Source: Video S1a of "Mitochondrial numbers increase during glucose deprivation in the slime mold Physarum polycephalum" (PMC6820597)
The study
The authors compare the mitochondria of plasmodia grown with glucose and of motile "mesoplasmodia" grown on agar lacking glucose, using electron microscopy of thin sections and stereology. They also image living microplasmodia by light microscopy.

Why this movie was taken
It is the bright field companion to an autofluorescence movie (380 nm illumination) of the same living microplasmodium. Microplasmodia (strain WT33 × LU898) are small, roughly spherical units of this giant amoeboid organism, grown in a shaken liquid culture with glucose. For imaging they were plated on thin glass-bottom dishes at 24 °C and viewed with a 40×/0.95 objective. Single grey bright field panel; no dye, label or fluorescent marker. The caption gives "frame rate = 10 s", taken here as 10 s between frames; 120 frames, so about 20 min if so. No clock is printed. Scale bar 25 µm.

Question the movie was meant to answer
What do the living microplasmodium and its contents look like in bright field, and what, if anything, changes over time?

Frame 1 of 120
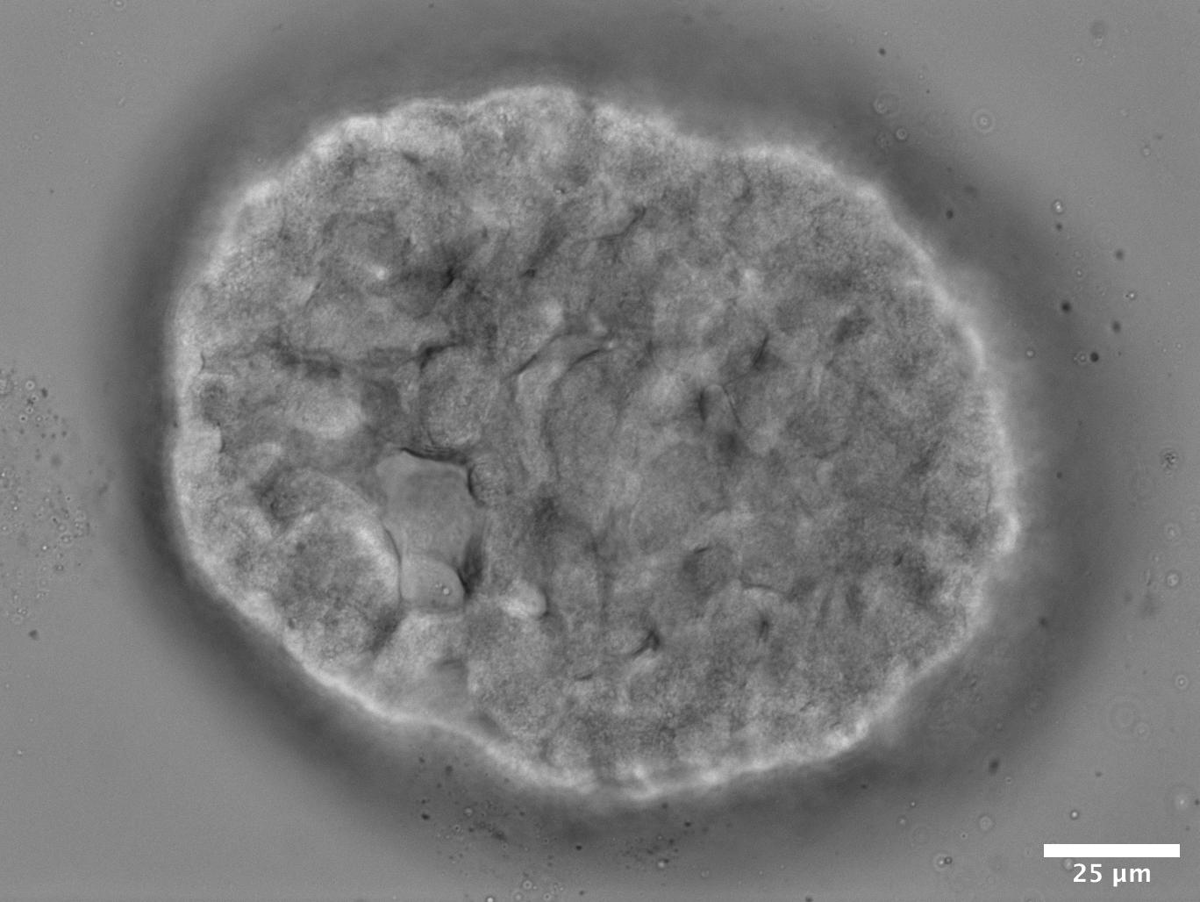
This microplasmodium is a single giant cell: many nuclei, mitochondria and vacuoles share one cytoplasm inside one plasma membrane, usually under a slime coat. In other Physarum work, a calcium-regulated actin-myosin cortex contracts rhythmically, typically every one to two minutes (PMC4057197). It squeezes the fluid endoplasm through the gel-like ectoplasm, while the plasma membrane folds deeply inward. Mitochondria supply the ATP, and this cell has been fed glucose in shaken culture, which keeps plasmodia small and rounded. The recording asks whether, once plated and still, it keeps its form or begins to contract, stream or spread, and gives context for the autofluorescence of its contents.

At this moment the cell is compact and apparently intact, about 155 by 130 µm, with a gently lobed margin and no advancing front or veins. Its cytoplasm is densely granular, as expected of a cell packed with organelles, but single mitochondria and nuclei cannot be identified in so thick an unstained body. Dark creases divide the interior into rounded lobes; these are probably membrane infoldings rather than walls between cells. A smooth space on one side, about 18 µm wide and nearly free of granules, is either a large vacuole or a pocket of such an infolding. Its lower end is a rounded, separately bounded body about 12 µm wide with a small granule in it, possibly a vacuole. One frame cannot show whether the cytoplasm is moving.

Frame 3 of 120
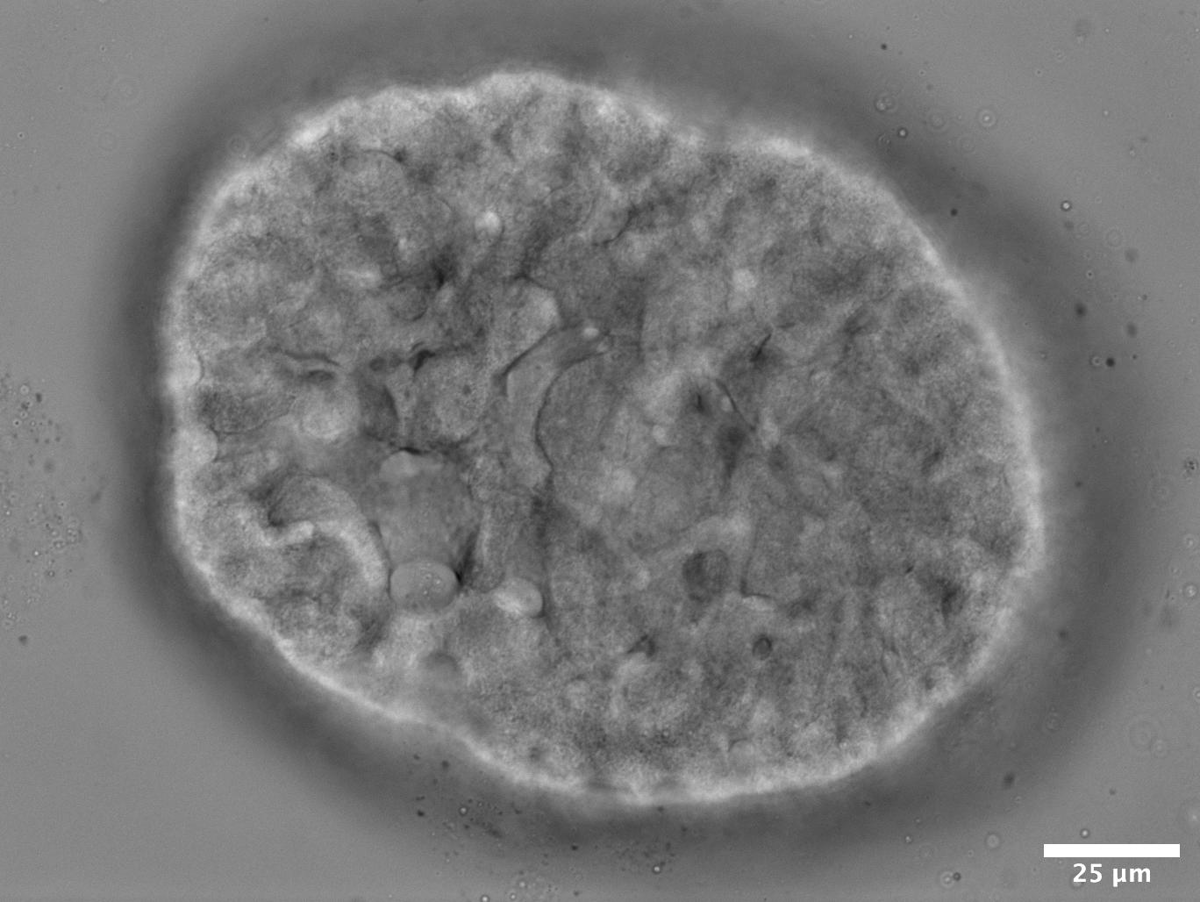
The microplasmodium is already mechanically active: within about 20 s its margin swells outward, most on the flank opposite the smooth space, where it advances roughly 4–5 µm, and its outline gains about 8% in area. The opposite side does not retract to match, so the whole cell is not simply drifting. Small particles outside both flanks also shift outward, probably pushed by the cell, its slime or the surrounding fluid; this argues against focus drift as the whole explanation. The scalloped margin becomes smoother on the advancing flank, as if the cortex there is relaxing while internal pressure fills it with endoplasm. Flattening onto the glass could look the same, and only a later retraction would reveal a contraction cycle.

The interior deforms too: infoldings bend and shift. The rounded body at the lower end of the smooth space, already outlined in the first frame, flattens slightly and its border sharpens, so a separate vacuole pressed against the space is a reasonable reading. Cytoplasmic flow itself cannot be followed at this interval.

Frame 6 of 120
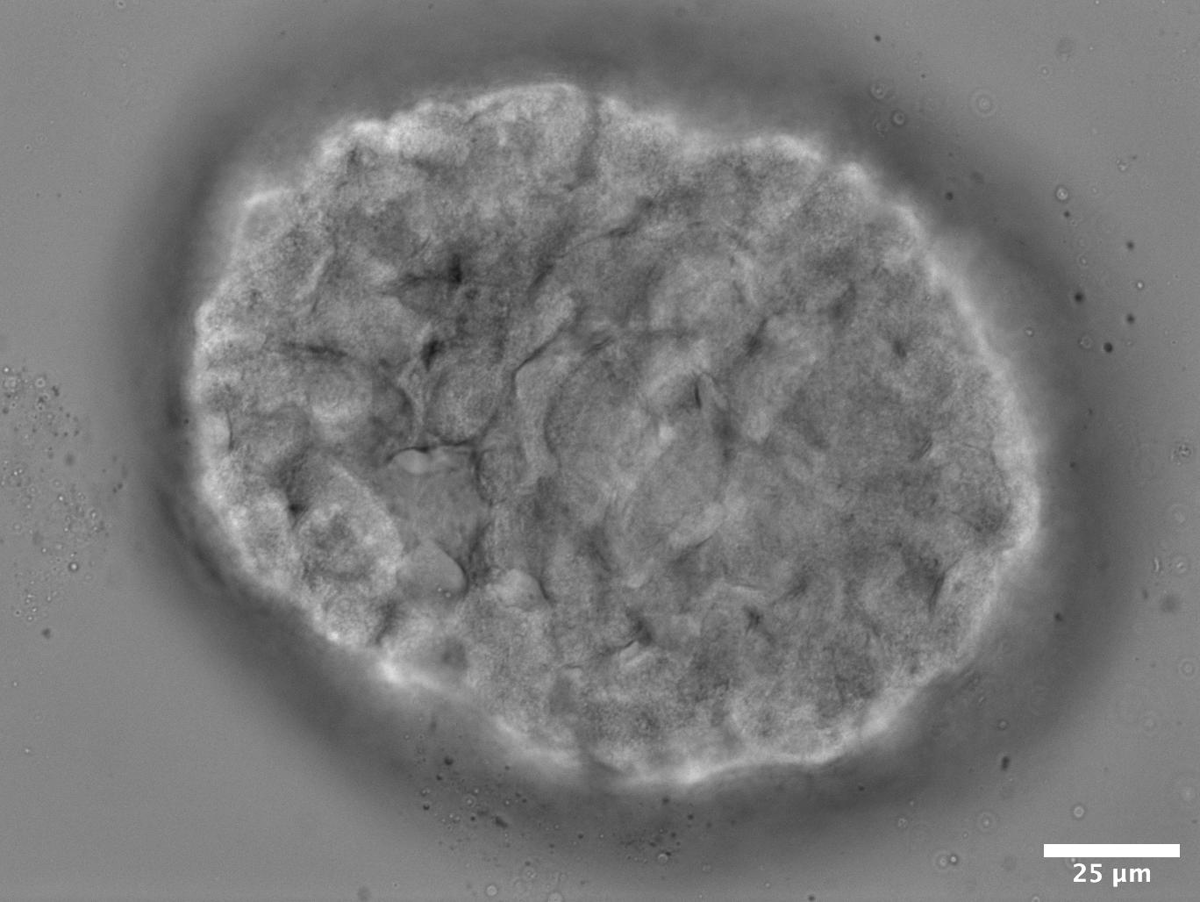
The microplasmodium now contracts, giving the retraction that was missing before. Over about 30 s, its outline shrinks progressively by roughly 10% in area. The flank beside the smooth space pulls in most, about 4–8 µm, while the opposite flank, which had swelled, withdraws only 1–2 µm over most of its length. This argues against simple flattening onto the glass, though a full cycle and its period are not yet established. Probably actomyosin is tightening the cortex, gathering the margin into the small scallops that reappear. The smaller outline need not mean lost volume, because the cell may thicken out of view. Outside debris beside the retracting flank moves inward with it, suggesting coupling through slime or fluid.

Contraction also reshapes the interior. Near that flank, a bent cleft narrows and its lobe becomes a fuller oval, while the adjoining vacuole-like body changes from round to wedge-shaped. Neighbouring cytoplasm is probably squeezing this deformable compartment; nothing shows it emptying. Small granules inside it shift position, suggesting fluid contents.

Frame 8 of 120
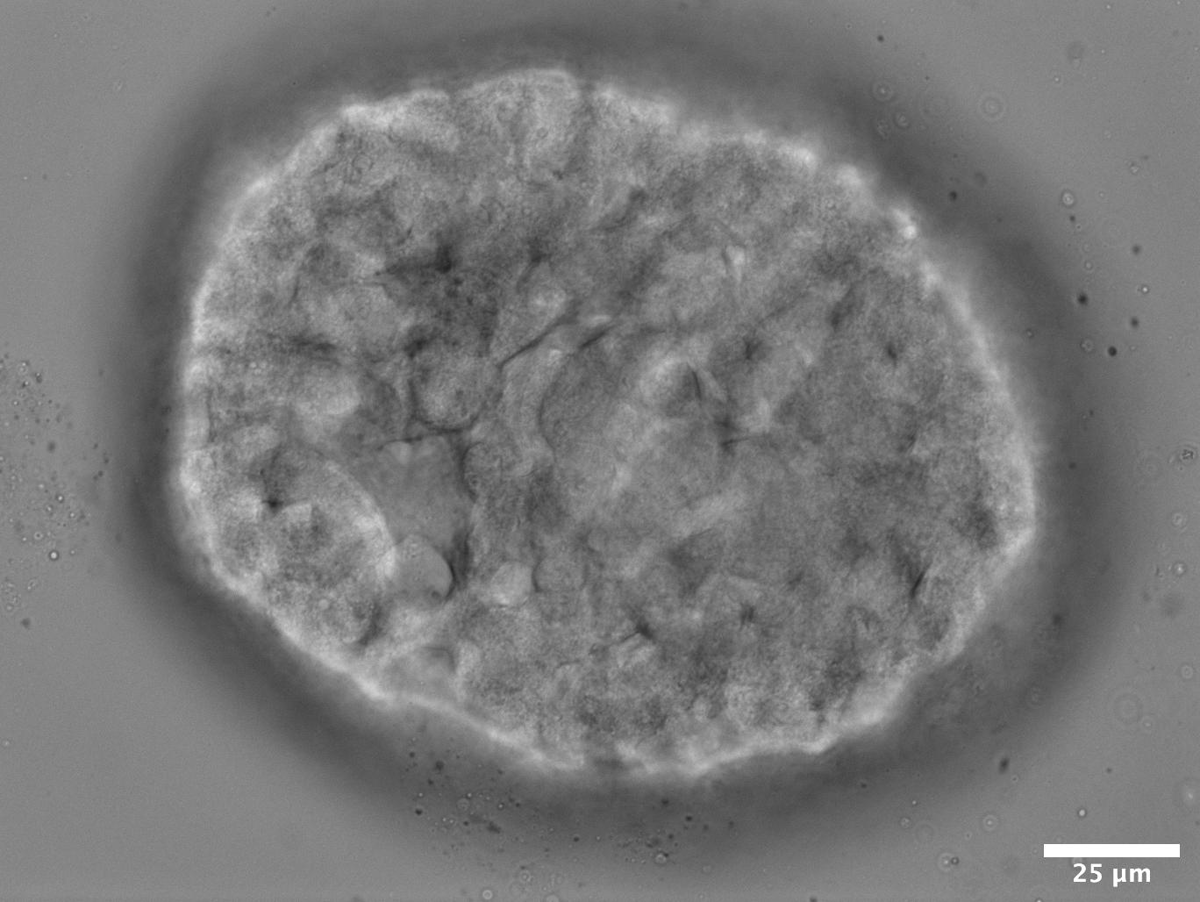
The microplasmodium has switched from contraction to local expansion. The flank beside the smooth space barely moves for about 10 s, then swells roughly 3–5 µm in the next 10 s, regaining only part of the ground it lost. The opposite flank stays nearly still and the lower margin draws in slightly, so the cell is probably redistributing its contents rather than enlarging everywhere. This is the other side from the one that swelled first, suggesting that cortical tension varies regionally. The likeliest cause is a relaxing actomyosin cortex that yields to endoplasm pushed in from elsewhere, though no stream is resolved.

The filling shows inside that flank: its scallops smooth out, and the granular lobe behind them broadens toward the margin. The vacuole-like body becomes narrower and taller, again without visible emptying. Debris outside moves outward with the flank, supporting mechanical coupling. Expansion, contraction and renewed expansion within about 70 s fit Physarum's known rhythm, but one reversal cannot set a period.

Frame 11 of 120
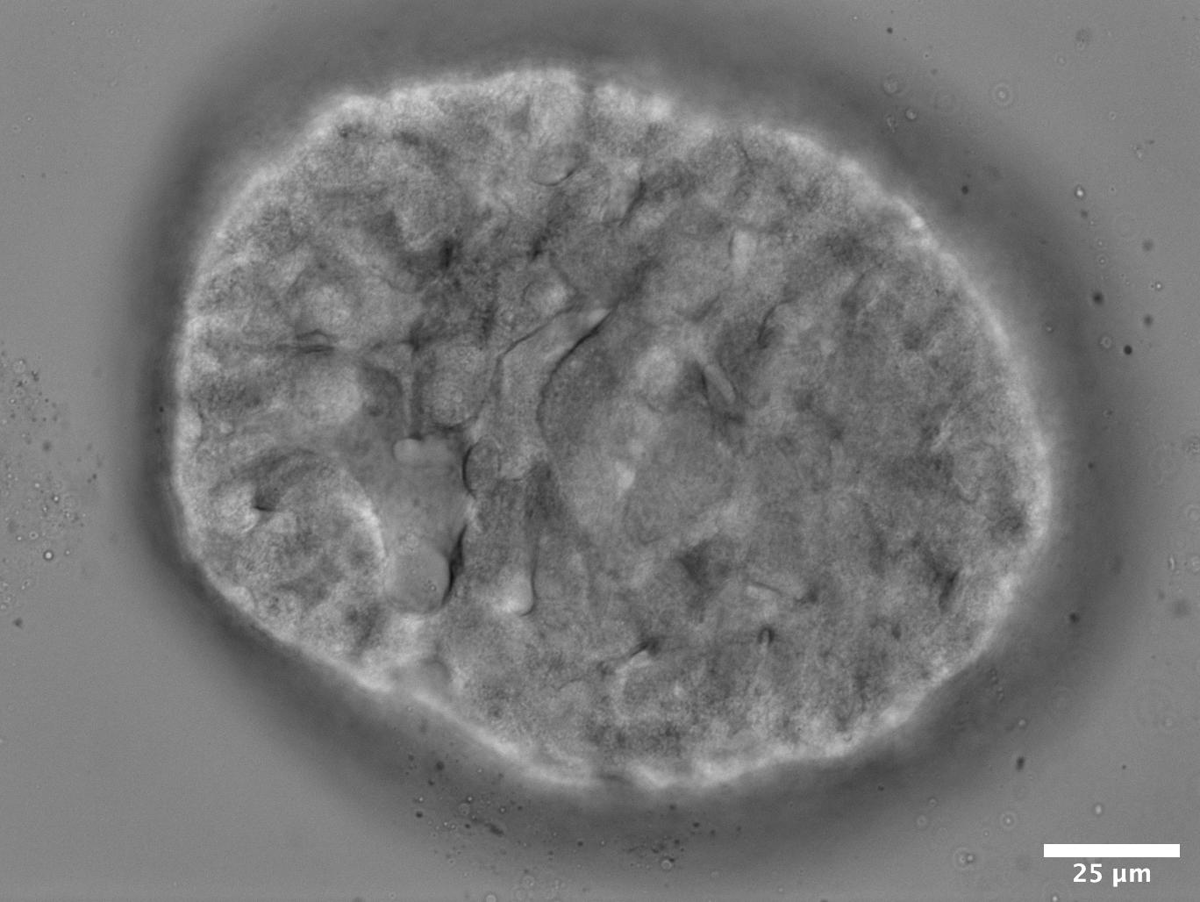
The microplasmodium keeps deforming, but the active region moves across the cell. The flank beside the smooth space bulges about 3 µm more in the first 10 s, then gives back roughly 2 µm and holds, while the outline's total area hardly changes. The opposite flank barely moves at first, then swells about 3 µm, mostly in the last 10 s, when the whole outline gains about 5% in area; debris beyond that flank moves outward too. This staggered order suggests that the cortex relaxes and tightens regionally, probably shunting endoplasm across the cell, though no stream is resolved. The far flank swells again about 80 s after its first swelling, compatible with Physarum's rhythm but still only one repeat.

Inside, the smooth space keeps roughly its size, but a narrow cleft leading into it becomes distinct, which favours an infolding that can open as the cell deforms; a shift in focal depth could contribute. The vacuole-like body becomes fuller and rounder without emptying, so its earlier narrowing was reversible.

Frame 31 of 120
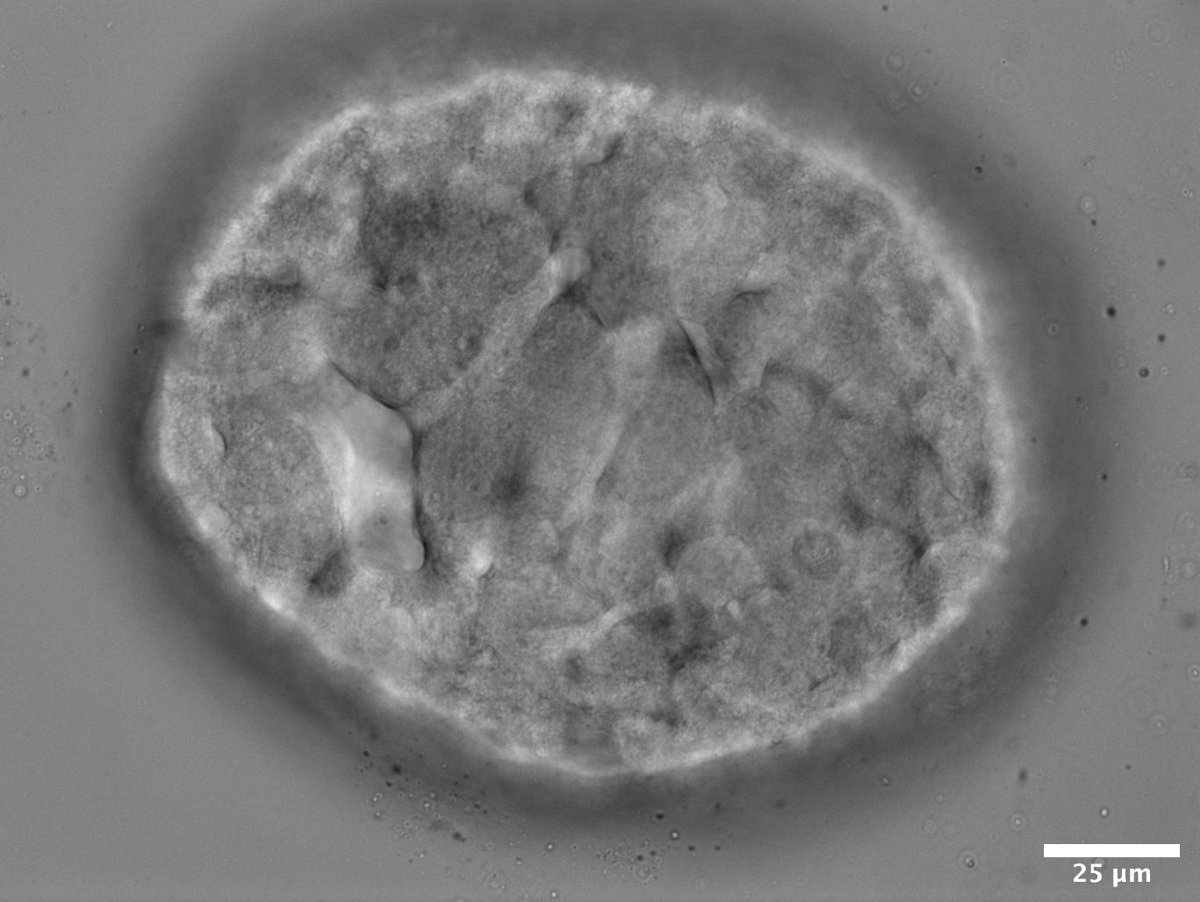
The microplasmodium now rocks: from about 150 s both flanks swing the same way together, toward the smooth-space side and back by about 5–12 µm, roughly every 50 s. Its width stays near 156–161 µm, so one side advances as the other withdraws, and this is neither whole-cell contraction nor swelling. Debris beyond either flank follows only about half as far, debris under the lower margin does not follow sideways, and the interior lags behind the margins, so stage drift does not explain it. Opposite sides of the cortex probably tighten in turn, shuttling endoplasm across; tilting of a rounded body could add to it. Antiphase oscillation is known from Physarum droplets (PMC4057197).

Meanwhile the interior lastingly reorganises. Above the smooth space, a round granular lobe grows from about 14 µm across and, mostly in the last 80 s, merges outlines with its neighbour into one lobe over 30 µm across; many short clefts nearby are lost. Endoplasm is probably filling these lobes as shallow membrane infoldings flatten out; a changed focal depth or slight rotation could contribute.

The oblique central cleft persists as a broad channel reaching the smooth space, which is now angular, moulded by swelling lobes. This fits a pocket of the infolding system better than a free vacuole. The vacuole-like body's border with it is now indistinct, so my separate vacuole is less certain.

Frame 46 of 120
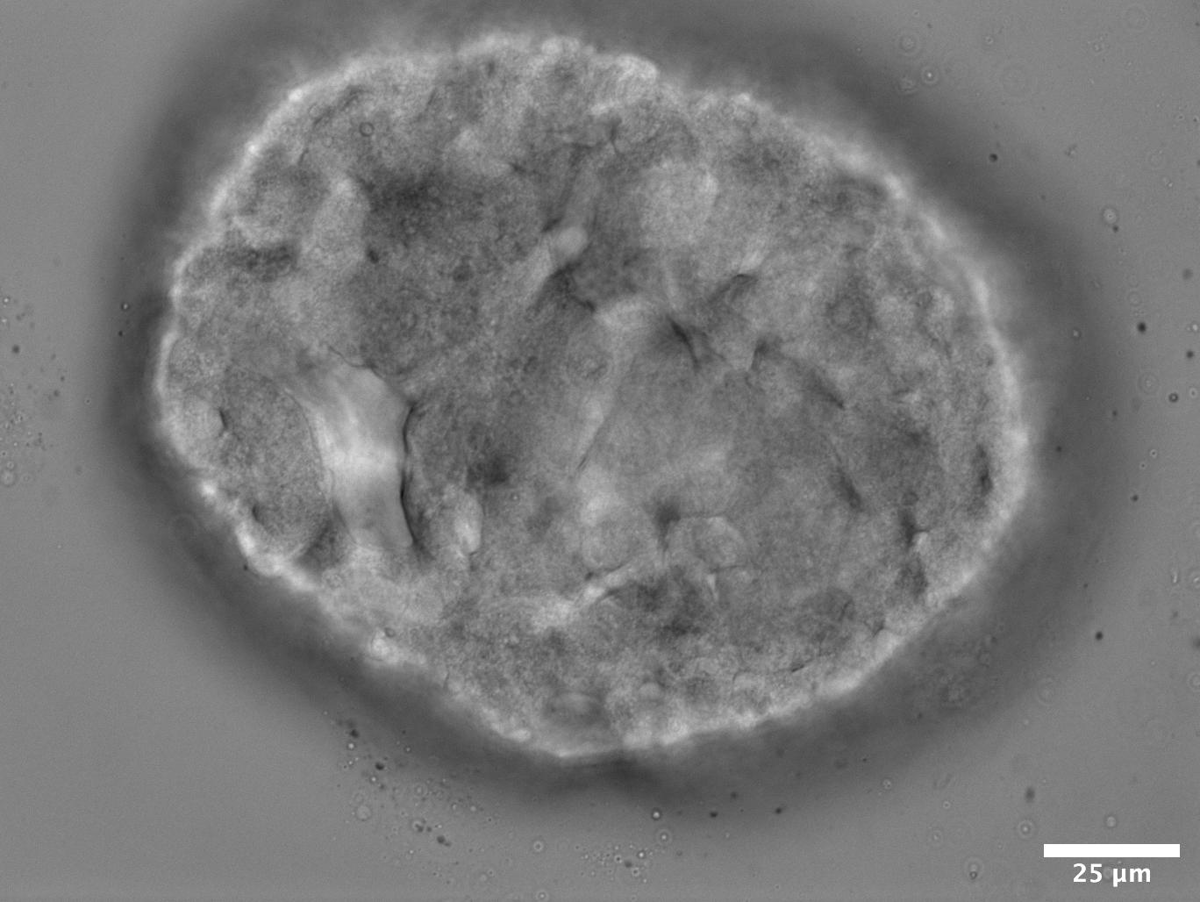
The microplasmodium keeps rocking: about every 50 s both flanks still swing together by 5–10 µm while the width holds near 155–162 µm, so the movement remains an exchange between opposite sides. The swings now sit on a slow net shift. Averaged over a swing, the upper and lower margins have both moved about 5–6 µm upward, and the smooth space has moved with them. Debris below the cell does not share this shift, so it is not simply a drifting field, but no front or trailing tail has formed and crawling is not shown. The margin is more finely scalloped without an evident loss of area, probably because cortical tension gathers the surface locally.

A rounded, clear-centred body about 5–6 µm wide becomes visible at the lower margin near the smooth space, protrudes slightly, then shrinks to a small bright remnant within about a minute. A membrane bleb being drawn back or a vacuole emptying would fit; no discharge is seen, and focus could contribute.

The smooth space persists as a curved band with a blurred lower end. The oblique channel leading to it fades in its lower half, where the flanking lobes now seem to meet. Lobes probably pressing together would close it, supporting an adjustable infolding system, although tilt could also hide it.

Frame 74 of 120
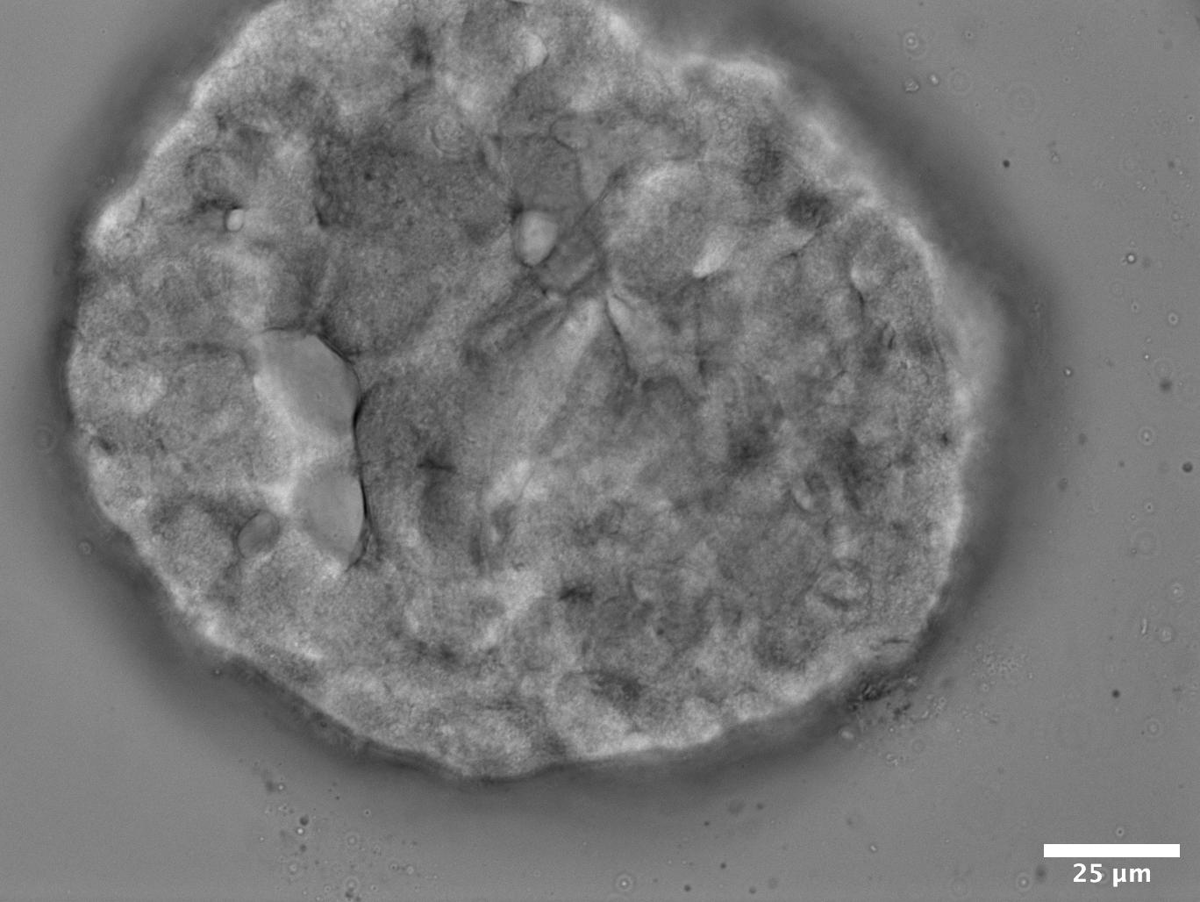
The microplasmodium switches from rocking to whole-cell breathing. About 30 s into this interval its outline starts to spread, gaining about 20% in area within 30 s, mainly on the smooth-space flank, then shrinks back. Two more swellings follow, their peaks 100–110 s apart, each widening the cell by about 10–13% over 40–60 s. Most of the visible margin now moves outward and inward together, probably because the cortex relaxes and tightens in step where it had alternated. Flattening and rounding up would change the outline in the same way, so volume need not change. This is about twice the rocking period; a mesoplasmodium in other work showed flow periods of both 0.57 and 1.14 min (PMC6478327).

Between the start and the end, the flank beside the smooth space advances some 15 µm and the contents follow by about 9 µm, while the opposite flank moves about 7–10 µm the same way. The cell's top leaves the field, so its height exceeds 143 µm. Flattening plus sliding or rolling could explain this; crawling is unproven, since no thin front or vein forms and nearby debris shifts partly with the cell.

The smooth space now appears as two rounded, sharply bordered compartments joined by a bright waist, with small vacuole-like bodies nearby. The lower compartment bulges and narrows without visible emptying. This revives the separate-vacuole reading I had weakened, although a pinched infolding or changed focal plane remains possible. Central clefts now converge like a star, suggesting lobes pressing together.

